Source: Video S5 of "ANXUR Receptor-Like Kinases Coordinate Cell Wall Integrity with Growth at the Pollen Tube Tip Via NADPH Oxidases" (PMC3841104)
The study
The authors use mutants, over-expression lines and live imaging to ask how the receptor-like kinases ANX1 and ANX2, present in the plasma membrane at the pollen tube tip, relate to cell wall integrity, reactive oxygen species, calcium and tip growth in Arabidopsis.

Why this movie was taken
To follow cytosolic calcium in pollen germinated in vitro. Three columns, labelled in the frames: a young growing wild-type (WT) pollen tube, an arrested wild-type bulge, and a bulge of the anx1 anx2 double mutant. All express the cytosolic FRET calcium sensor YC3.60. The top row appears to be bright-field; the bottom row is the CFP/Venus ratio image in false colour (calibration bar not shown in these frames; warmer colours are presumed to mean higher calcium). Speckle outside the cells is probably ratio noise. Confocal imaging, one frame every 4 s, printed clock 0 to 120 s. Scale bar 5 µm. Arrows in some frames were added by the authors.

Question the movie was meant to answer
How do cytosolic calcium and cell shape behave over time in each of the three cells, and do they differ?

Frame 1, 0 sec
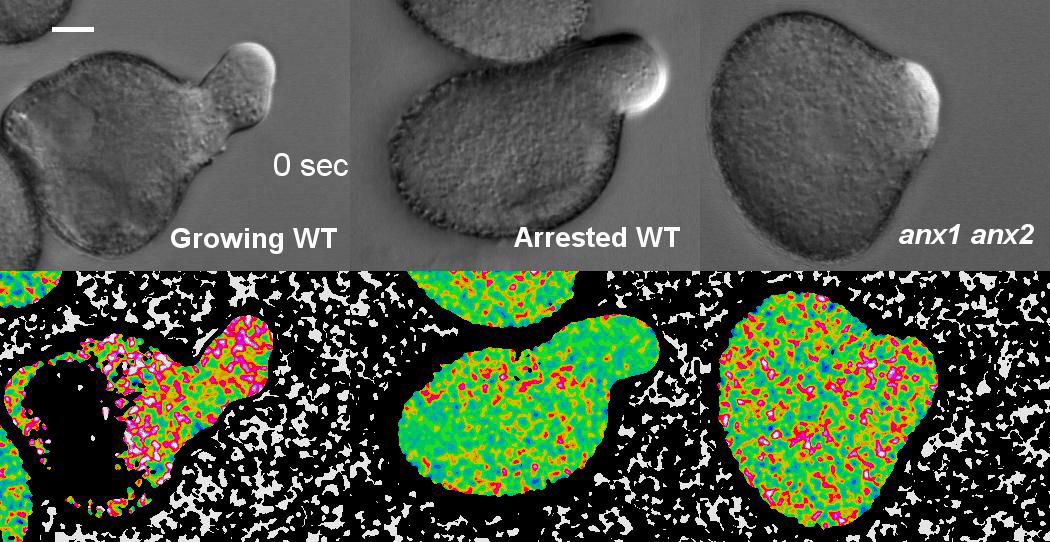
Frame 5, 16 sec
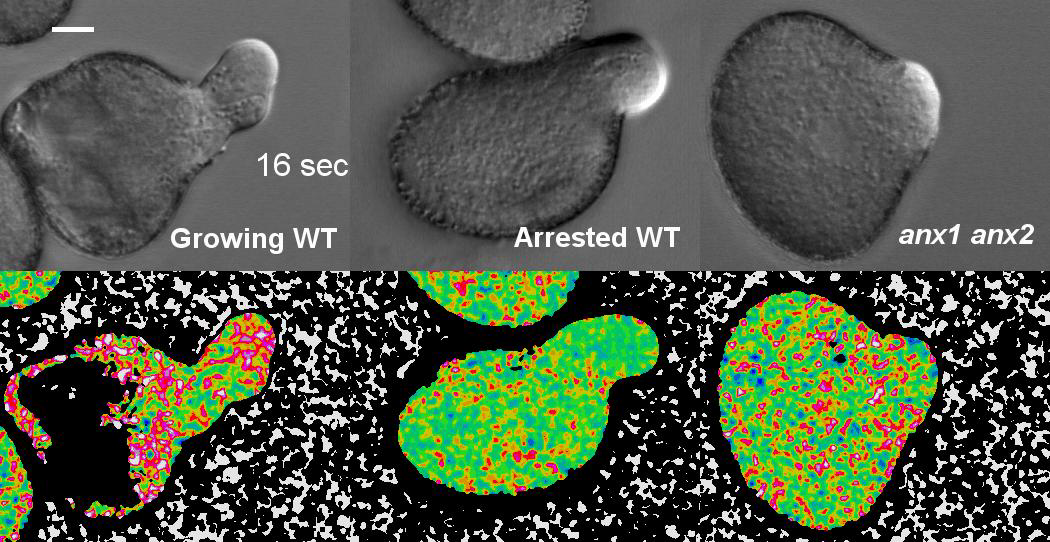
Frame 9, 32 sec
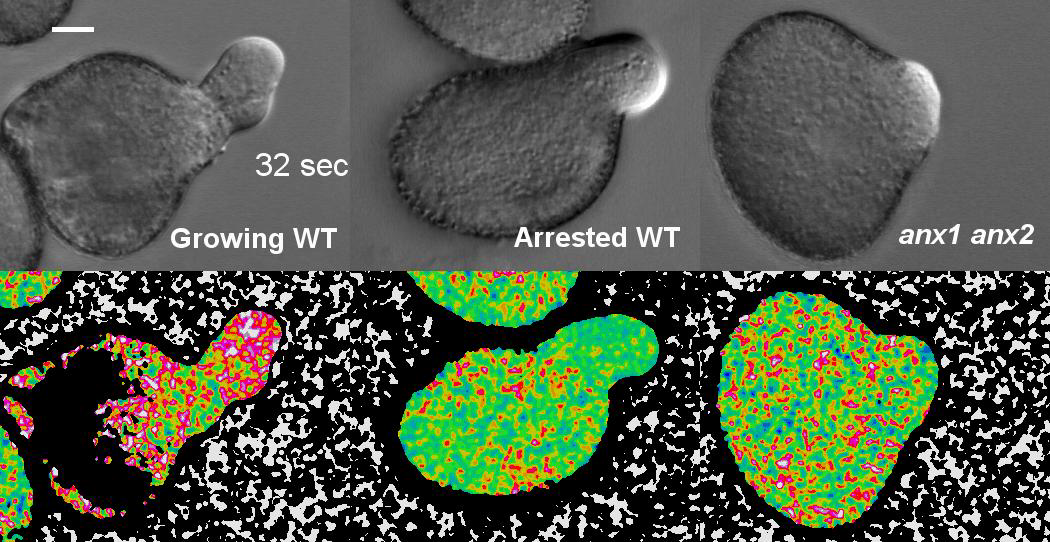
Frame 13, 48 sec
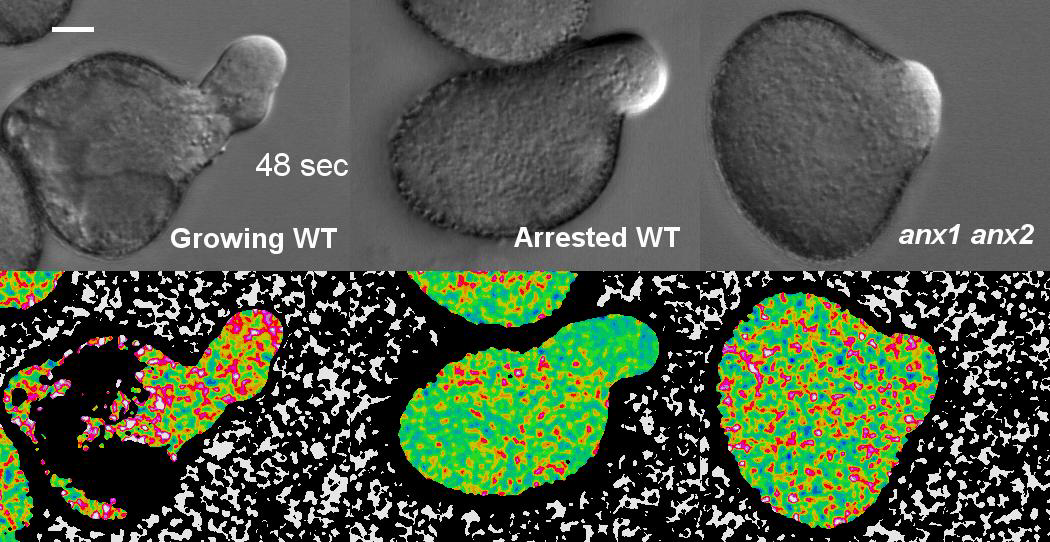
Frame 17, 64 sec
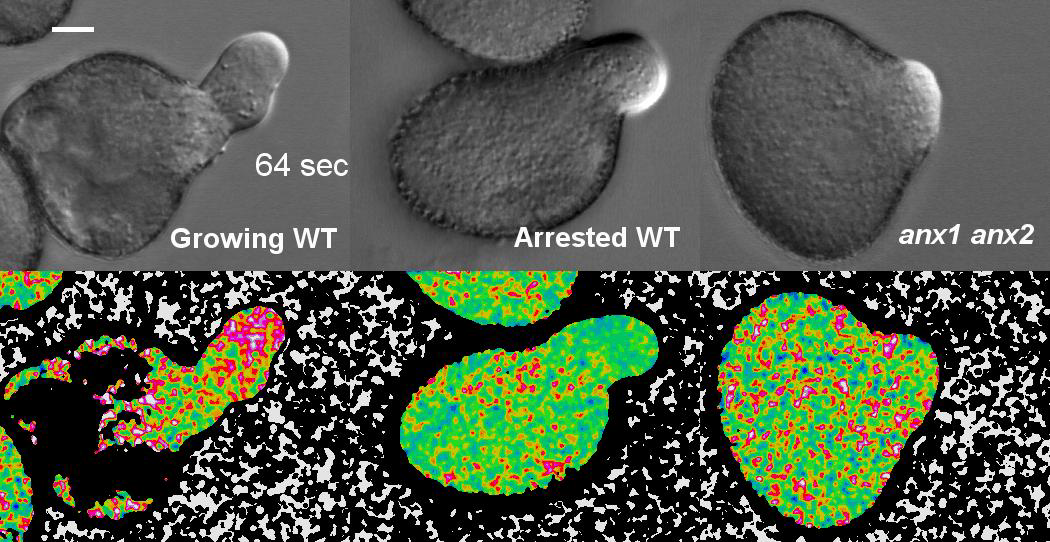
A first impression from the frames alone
Tip calcium may pulse every ~24 s, then about twice as often once growth is steadier. Seen: besides the noted peaks at 32, 56, 92 and 104-108 s, the dome also looks raised near 8 s and again at 80 s, easing at 84 s. Crests near 8, 32, 56, 80 and 104 s are about 24 s apart, with an extra crest at 92 s, so late crests are about 12 s apart. The notes called this timing irregular. Inference: the tip oscillator may double its frequency, or a second source may fire between beats, as the young tube moves from stop-start to steadier extension. Established: tip calcium oscillates in many growing pollen tubes. Caution: crests were judged by eye from noisy false colour, and a 12 s interval is only three samples.

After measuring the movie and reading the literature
Uneven tip calcium in one young pollen tube
In one young Arabidopsis pollen tube, tip calcium varied more than measurement noise, but a hint of a 24-second beat depended on how the tip was measured, and this short, noisy movie cannot tell whether the beat later doubled.

The main limit comes first: there is one young growing tube, with a frame every 4 s for 2 minutes, and only coloured ratio pictures. The proposed change from 24 s to 12 s cannot be tested well here. Simulated extra crests of realistic size were recognised as separate in only 9-35% of runs.

Tip calcium matters because growing pollen tubes keep it high at the tip. In lily it oscillates regularly; Arabidopsis tubes often show no regular rhythm. I recovered approximate ratios with the published bar and followed the moving tip with the authors' 4 µm circle.

What is seen: tip calcium varies more than measurement noise in 7 of 7 regions tried. Peaks near 32, 80 and 104 s appear in 6 of 6 ROI variants and at 92 s in 5 of 6. The 56 s crest is at 56 s in one, and near 64-68 s in five. The 8 s crest is never clear, though 8 s is slightly above both neighbours in 5 of 7 regions. Calcium is high at 76-108 s and then falls.

Is there a beat? No spectral peak stands out (p about 0.6). Folding at 24 s gives corrected p 0.018-0.020 in the two largest regions, but not in the others, and one of those two weakens to 0.066 under a second null after trimming its edge. This is a hint, not a result. Subtracting the shank removes it, but that test has low power, so it does not decide between tip and whole-tube calcium.

Is there doubling? A flat plateau at 88-108 s is not rejected in 7 of 7 regions. The trough between the late crests nevertheless has the expected sign in all seven and reaches z 2.06 in one. I leave it undecided and unlikely.

In Video S6, 0 of 3 longer wild-type tubes are periodic, with good power for a sustained 24 s wave. One mutant of three gives p 0.007 at 24 s, about 0.04 after six tests.

The authors report no regular calcium oscillation in steadily growing wild type and only averages for young tubes. PMC5853864 reports steady and oscillating Arabidopsis tubes and transitions, so even a confirmed beat would be a case of a known kind. Cause, a link with growth, and any second calcium source are untested. I commit to uneven fluctuation (about 70%), weak beat 22%, doubling 5%.

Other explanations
1. Weak beat of about 24 s without doubling (about 22%). FOR: evenly spaced maxima and large-region folds. AGAINST: ROI dependent, about four cycles, period chosen from the same data, no global peak. Whether it belongs to the tip or to the whole tube is open: tip and shank correlate (r 0.63), and subtraction has low power.
2. Doubling or second source late (about 5%). FOR: 92 s peak in 5 of 6 ROIs, trough z above 1.645 in 2 of 7. AGAINST: flat plateau not rejected in 7 of 7, late 12 s power 0.02-0.03 in circle and cap. Essentially untestable: 9-35% power.
3. Optical or scan-wide change (about 3%). AGAINST: neighbouring grains correlate only 0.16-0.21 with the dome, no duplicate frames. Focus or path length inside the tube not excluded.
Growth link, not exclusive of the above: zero-lag r 0.36 between dome calcium and smoothed growth, significance untested. Growth was stop-start (about 4 µm/min near 28 s, 0.5 near 40 s), then 2.3-2.8 µm/min at about 80-110 s, slowing to 1.1 at the end; the reader's growth account is fair up to that slowing.

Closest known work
Nearest: PMC5853864 (passages opened). Same species and ratiometric tip calcium; steady tubes with no detectable oscillation, arrested tubes with fast spikes, and oscillating tubes with slower calcium synchronised to growth, with transitions between states. Differs: wavelet kymograph analysis; no doubling or newly germinated stage in the passages read. PMC3841104 (source, passages opened): no regular oscillation in steadily growing wild type. PMC4127481 (passages opened): hypotonic medium halves growth period, about 50 to 25 s; a treatment/model result. PMC6092427 (abstract opening only): lily, pulse wavelength steadier than period. Left as new: nothing established; only a candidate beat in one young tube.

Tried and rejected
First script crashed. Hue scale replaced by the published bar. Six ROI variants, cap, shank and difference; spectra, folding, shuffle and AR(1) nulls, plateau and trough tests, injected sines and pulses, grain control, growth lag, six S6 tubes. The arbitrary 0.36 threshold in a check was replaced by a simulated one in a check. Withdrawn from my first draft: that subtracting the shank argues against a tip beat, and that doubling is refuted; a check shows low power for both. No open copy of Iwano et al. found.

